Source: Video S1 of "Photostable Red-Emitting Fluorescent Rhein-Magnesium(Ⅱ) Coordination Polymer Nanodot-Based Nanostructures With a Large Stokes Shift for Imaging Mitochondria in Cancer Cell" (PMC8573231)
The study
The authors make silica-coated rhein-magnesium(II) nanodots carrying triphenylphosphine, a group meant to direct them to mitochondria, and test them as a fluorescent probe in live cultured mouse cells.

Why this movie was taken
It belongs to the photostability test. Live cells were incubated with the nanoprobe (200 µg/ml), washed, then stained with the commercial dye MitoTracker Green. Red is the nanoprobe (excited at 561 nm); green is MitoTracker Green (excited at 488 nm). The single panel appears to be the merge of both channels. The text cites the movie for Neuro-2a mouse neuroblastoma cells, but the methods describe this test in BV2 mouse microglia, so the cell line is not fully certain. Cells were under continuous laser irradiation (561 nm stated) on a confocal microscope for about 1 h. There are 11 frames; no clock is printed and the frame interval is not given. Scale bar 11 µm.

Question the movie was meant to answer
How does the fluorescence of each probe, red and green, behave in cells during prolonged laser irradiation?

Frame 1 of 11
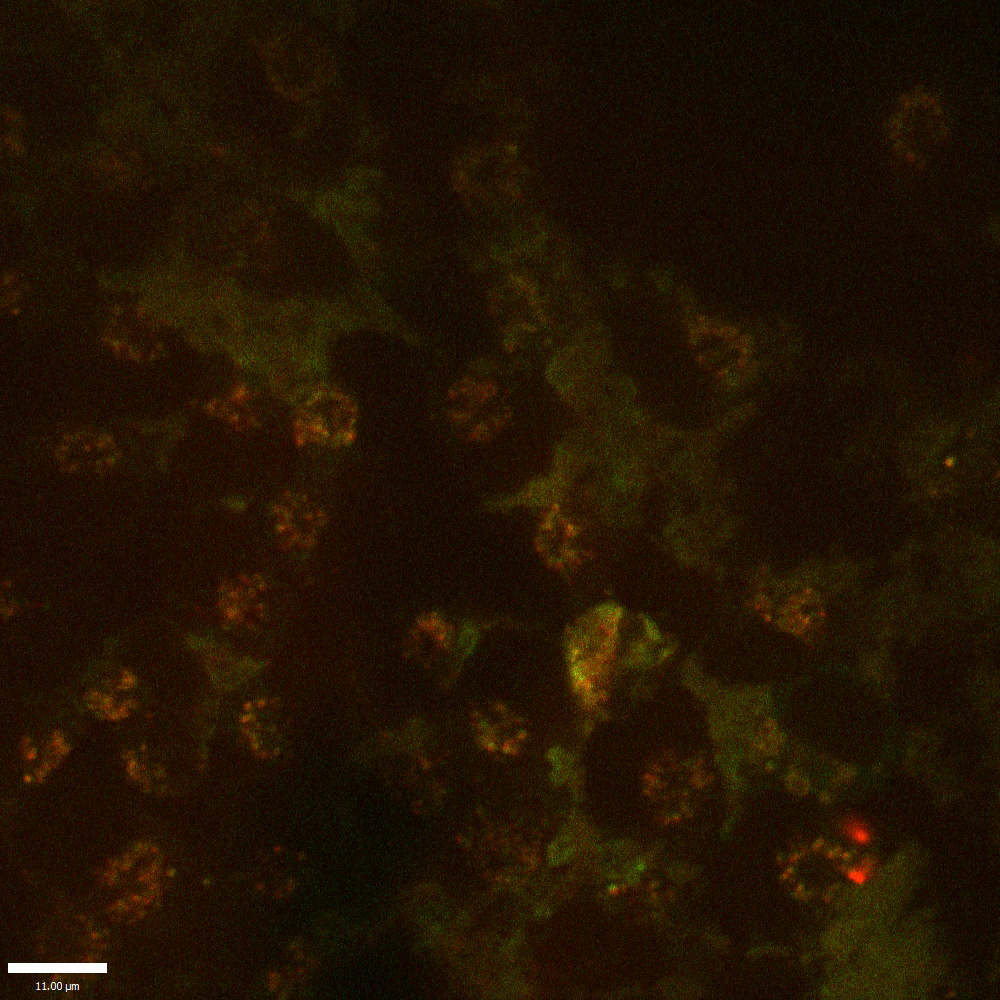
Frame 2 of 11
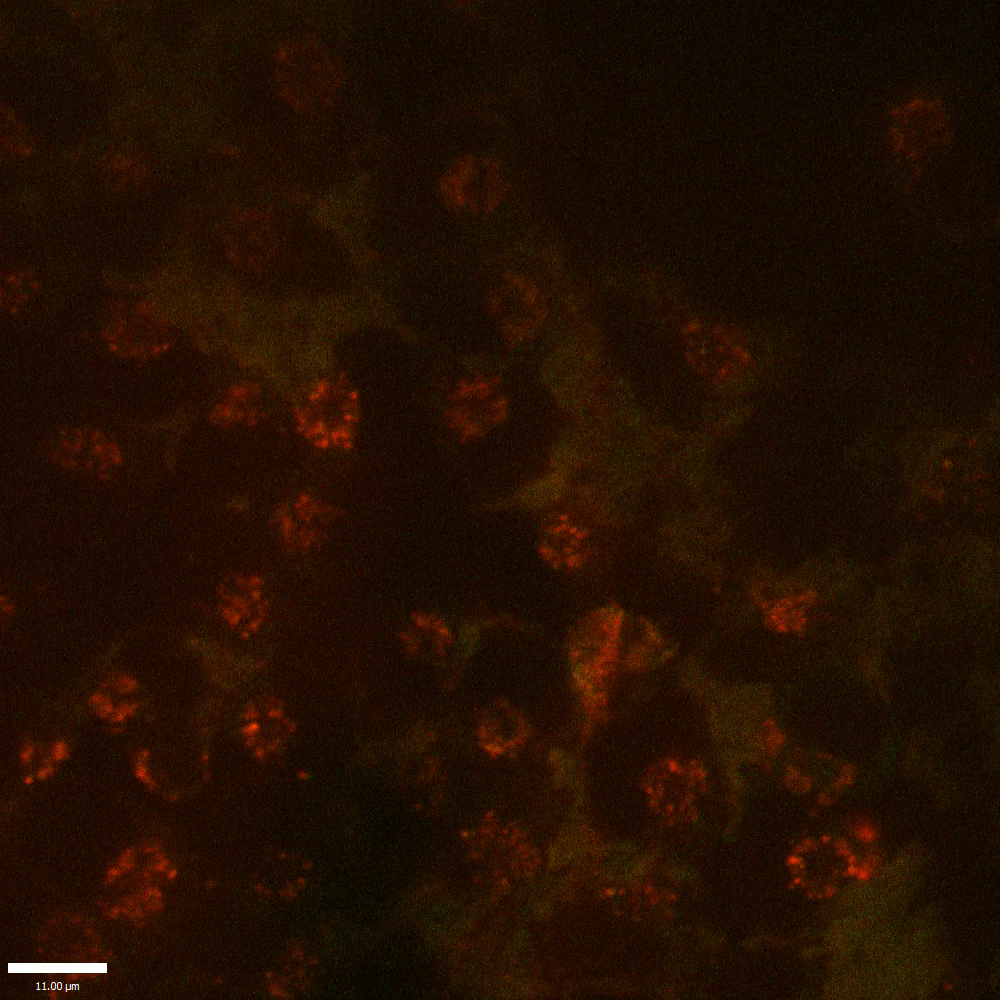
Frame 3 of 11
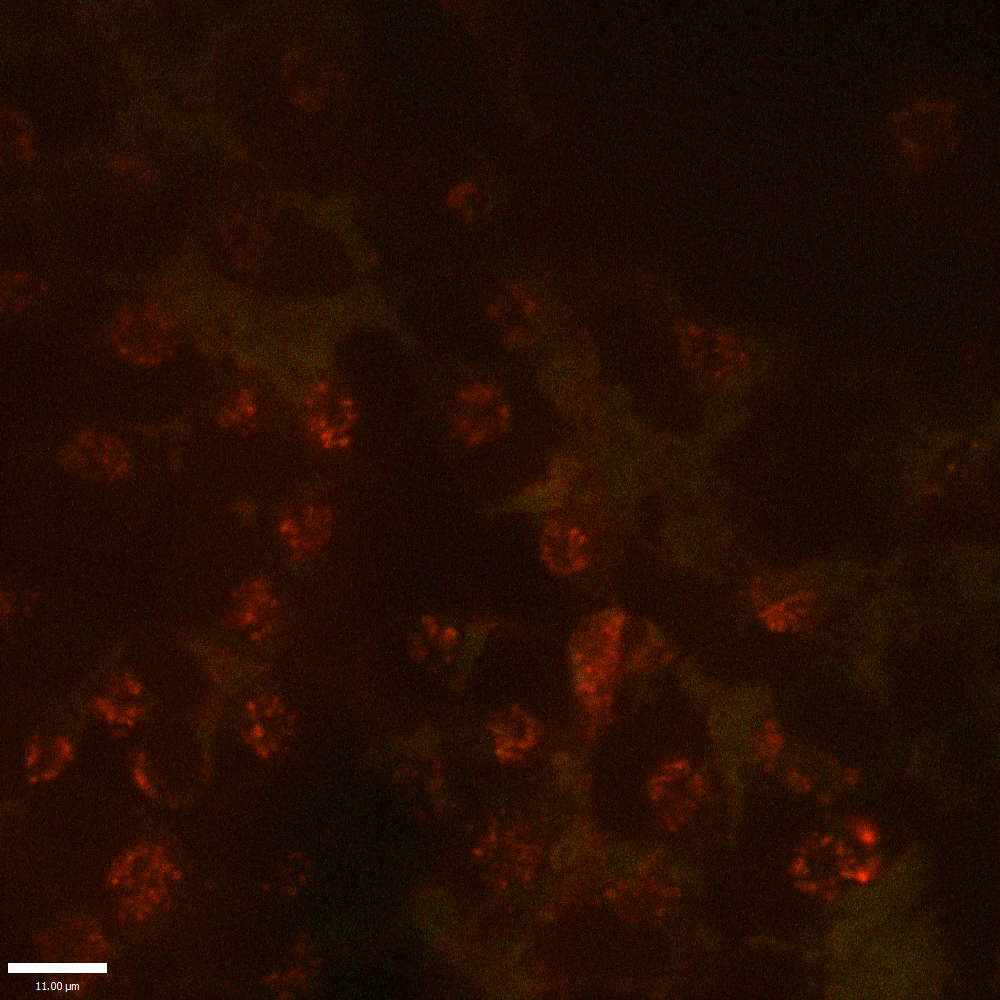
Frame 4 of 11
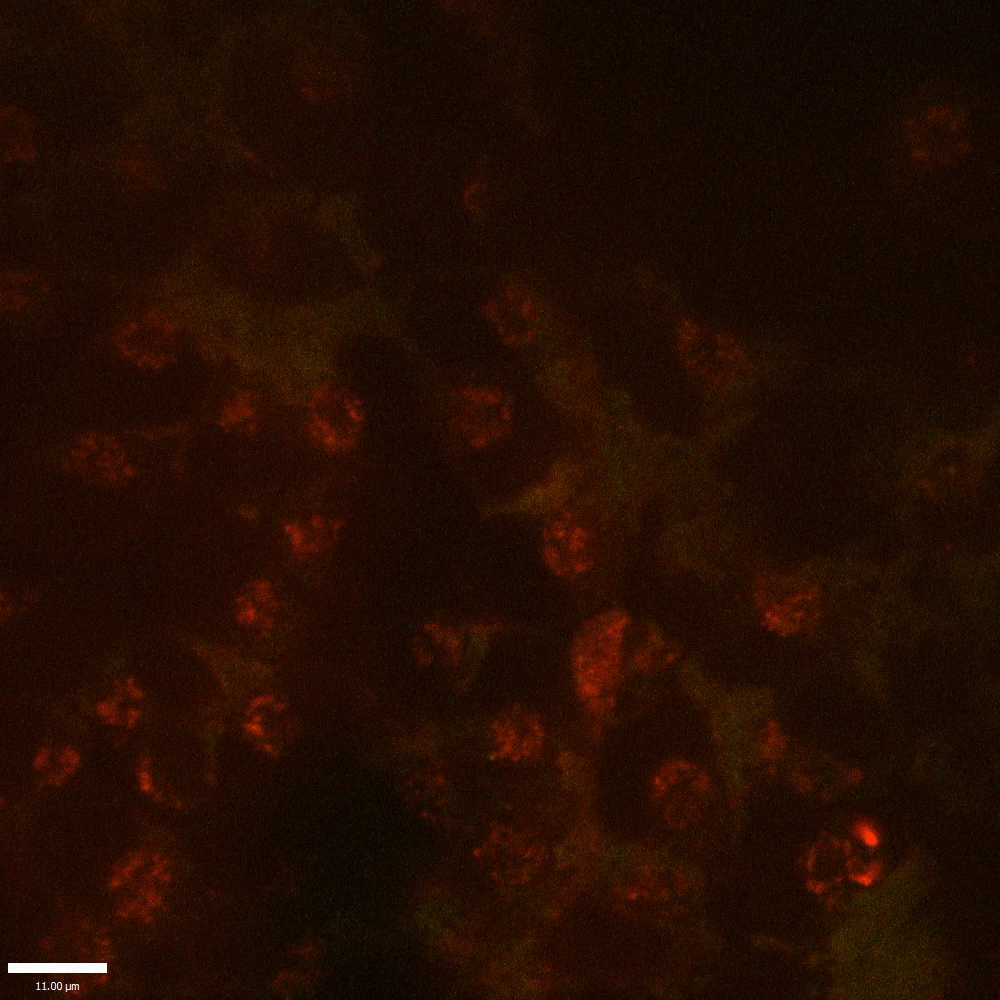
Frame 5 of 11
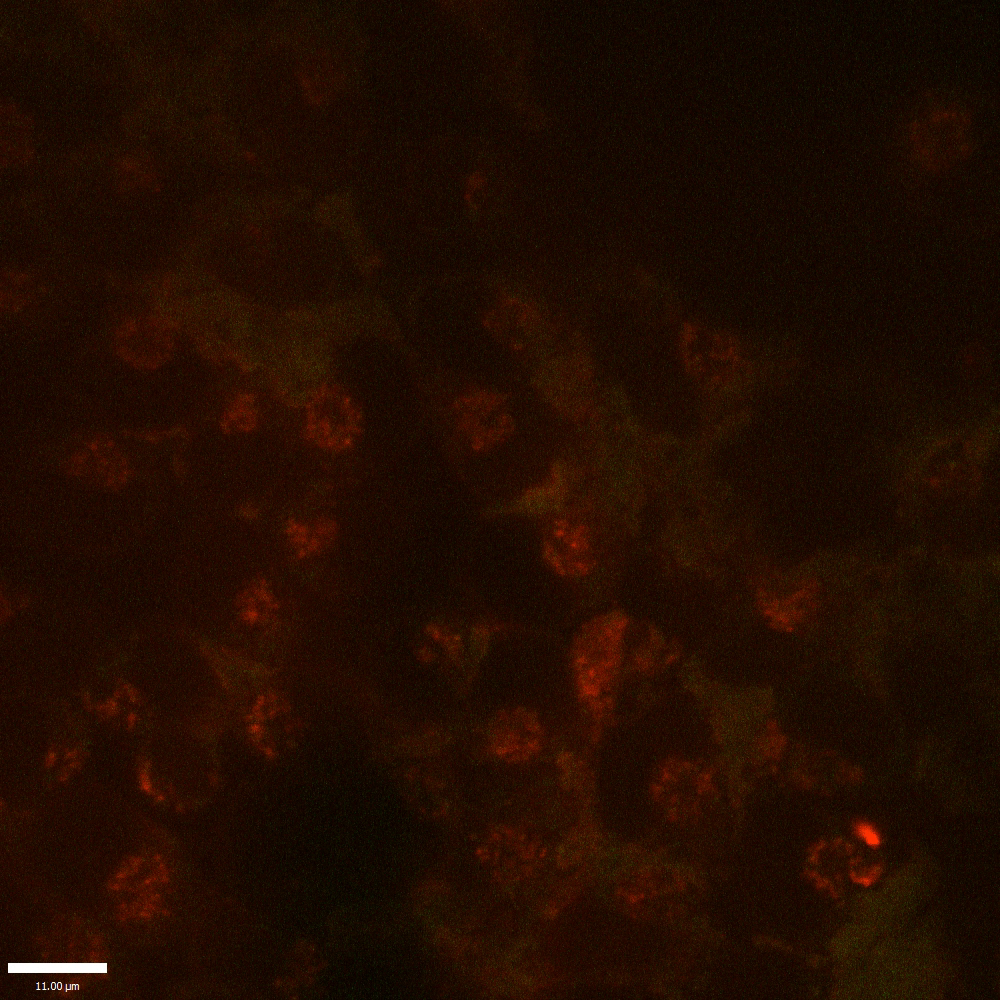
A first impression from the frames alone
MitoTracker Green disappears fastest where it shares space with dense nanoprobe, so the nanoprobe may sensitise its loss. Frames: the clusters lose about nine tenths of their MitoTracker signal by frame 2, and the compact cell loses about four fifths. The diffuse bodies, which have roughly half the nanoprobe-channel signal, lose only about half and then fade slowly. Established knowledge: excited anthraquinones such as rhein can generate reactive oxygen species. Inference: the nanoprobe could speed the oxidation of neighbouring MitoTracker, in which case the comparison is not of two independent dyes and makes MitoTracker look less stable than it is. Simpler explanations are a bleach-resistant autofluorescent part in the diffuse pool, different local oxygen or dye chemistry, or focus loss from clusters. Focus loss is unlikely to dominate at frame 2, because the nanoprobe granules sharpen there.

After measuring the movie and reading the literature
Green mitochondrial dye fades unevenly between cell compartments
In one field of cells the green mitochondrial dye nearly vanished from granules and from one compact cell within one frame interval but only about halved in smooth cell bodies; the movie does not show that the red nanoprobe caused this, because the loss did not clearly track the amount of nanoprobe within a given kind of structure.

The tests that would settle cause, such as cells with MitoTracker alone or one laser at a time, are not in this movie. It is one field without a control. What can be checked is whether the loss is uneven, and whether it tracks the nanoprobe.

It is uneven. The merged display adds 0.15-0.21 of red to green. With that removed, 36 of 39 granular clusters keep less green at frame 2 than the lowest of four diffuse regions. Clusters keep a median 18-25%, diffuse regions 45-65%. Granule-specific green drops to a median 10.5%, and below 35% in 30 of 31 measurable clusters. The single compact cell keeps about a quarter. Red granules sharpen at frame 2, so defocus is not the cause.

Does the loss track the nanoprobe? For whole clusters, yes: retention falls with red (rho about -0.57, 39 clusters). But whole-cluster values blend granules with slow-fading haze, and dimmer clusters contain proportionally more haze. Using only fine-scale granule signal, the relation is weak and not significant (rho -0.21, p = 0.27, 31 clusters). In the compact cell, an almost threefold range of red changes the green kept only from 0.27 to 0.24, with a correlation interval spanning zero. At equal red, granular areas keep 0.38 and smoother areas 0.53.

Results against my reading remain. Granular tiles still show a modest relation after the slow part is subtracted (rho -0.19, 95% -0.28 to -0.10), and redder tiles lose more at equal initial green. The fast pool is not uniform either: the part left is 0.29 in dim areas, 0.13 in fairly red ones and 0.19 in the reddest. A rate proportional to red predicts 0.01 at the top, so strong sensitisation does not fit; a weak or saturating effect is not excluded.

The best account is that several green pools fade at different speeds, and nanoprobe marks where the fast pool lies. Their chemical identity is inferred.

Figure 6 prints the same field and pattern, but the paper reports one percentage per dye. Figure 4's 4 h row is also this field and is labelled Neuro-2a, in conflict with Methods. The BV2 repeat, Figure S6, could not be opened. Compartment-dependent bleaching is established, as is bleaching of a cyanine by an attached photosensitiser. The use of this result is a caution: a whole-field 52% blends pools and understates how fast the granule dye was lost.

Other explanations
1. Nanoprobe sensitises MitoTracker loss (first reader), about 0.15 as a material contributor. For: the negative associations listed above; nanoprobe absorbs at 520 nm; some anthraquinones make superoxide and singlet oxygen; a half-dependent rate model matches the tiles up to red about 55. Against: no detectable relation for granule-specific green (31 clusters) or in the compact cell (n = 1); a rate proportional to red predicts 0.51 to 0.01 of the fast part left and a half-dependent one 0.32 to 0.04, observed 0.29 to 0.13 then 0.19 at the top. Weak or saturating sensitisation is not excluded.
2. Focus or movement, about 0.08 as main cause. For: clusters correlate 0.36-0.98 with the next frame, mostly 0.7-0.9. Against: red granule contrast rises as green collapses.
3. Red-to-green display leak, about 0.03 as main cause: real, but hides loss in red-rich places; ordering survives both leak values. The size of the loss in red-rich places does depend on it.
4. Dye leaving mitochondria rather than bleaching, about 0.1, overlapping: no green rise in the diffuse pool, but one interval is too coarse to exclude it.
5. Energy transfer to the nanoprobe: no evidence either way.

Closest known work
Nearest for the explanation I favour: PMC9373304 (opened, passages): bleaching kinetics differ by dye and compartment and separate probe from autofluorescence; different dyes and organisms, no MitoTracker or nanoprobe. What is left as new here is only the example: MitoTracker Green in nanoprobe-loaded cells, one field.
Nearest for the reader's mechanism: PMC6222364 (opened, passages): singlet oxygen from a photosensitiser bleaches a covalently linked cyanine dye; tumours and solution. A separate nanoprobe acting on MitoTracker would be new, but it is not shown.
PMC5517063 (opened, passages): rubiadin anthraquinones make superoxide and some singlet oxygen under blue light in yeast biofilm; not rhein-magnesium in silica.
PMC8161535 (opened, passages): images MitoTracker Green cells with light-induced mitochondrial swelling and ties cyanine bleaching to triplet states, so no second sensitiser is needed.
PMC6271172 (abstract only): pixel-wise bleaching with autofluorescence as confound.
PMC12251607 (abstract only): barium titanate/rhein conjugates reduce prostate cancer cell viability by 18% under near-infrared light; not a dye-bleaching test.
None of my nine searches returned MitoTracker Green loss sensitised by a rhein nanoprobe.

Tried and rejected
Raw green without unmixing (display leak). Small red-poor, green-rich structures tracked by brightest position: they kept more green (right lobe of the compact cell 35% v left 40%, other patches 44-86%), which would favour the reader in part, but that search biases retention upward, so flow-aligned tiles were used instead. Detection check: simulated red-dependent rates give clear gradients in the same bins, a uniform rate with noise gives none; the observed bins are not flat (0.29 to 0.13, then 0.19), so a single uniform fast rate is also rejected. Tiles are spatially correlated; block bootstraps used. Most of the fast loss falls in one interval, so true rates cannot be fitted.

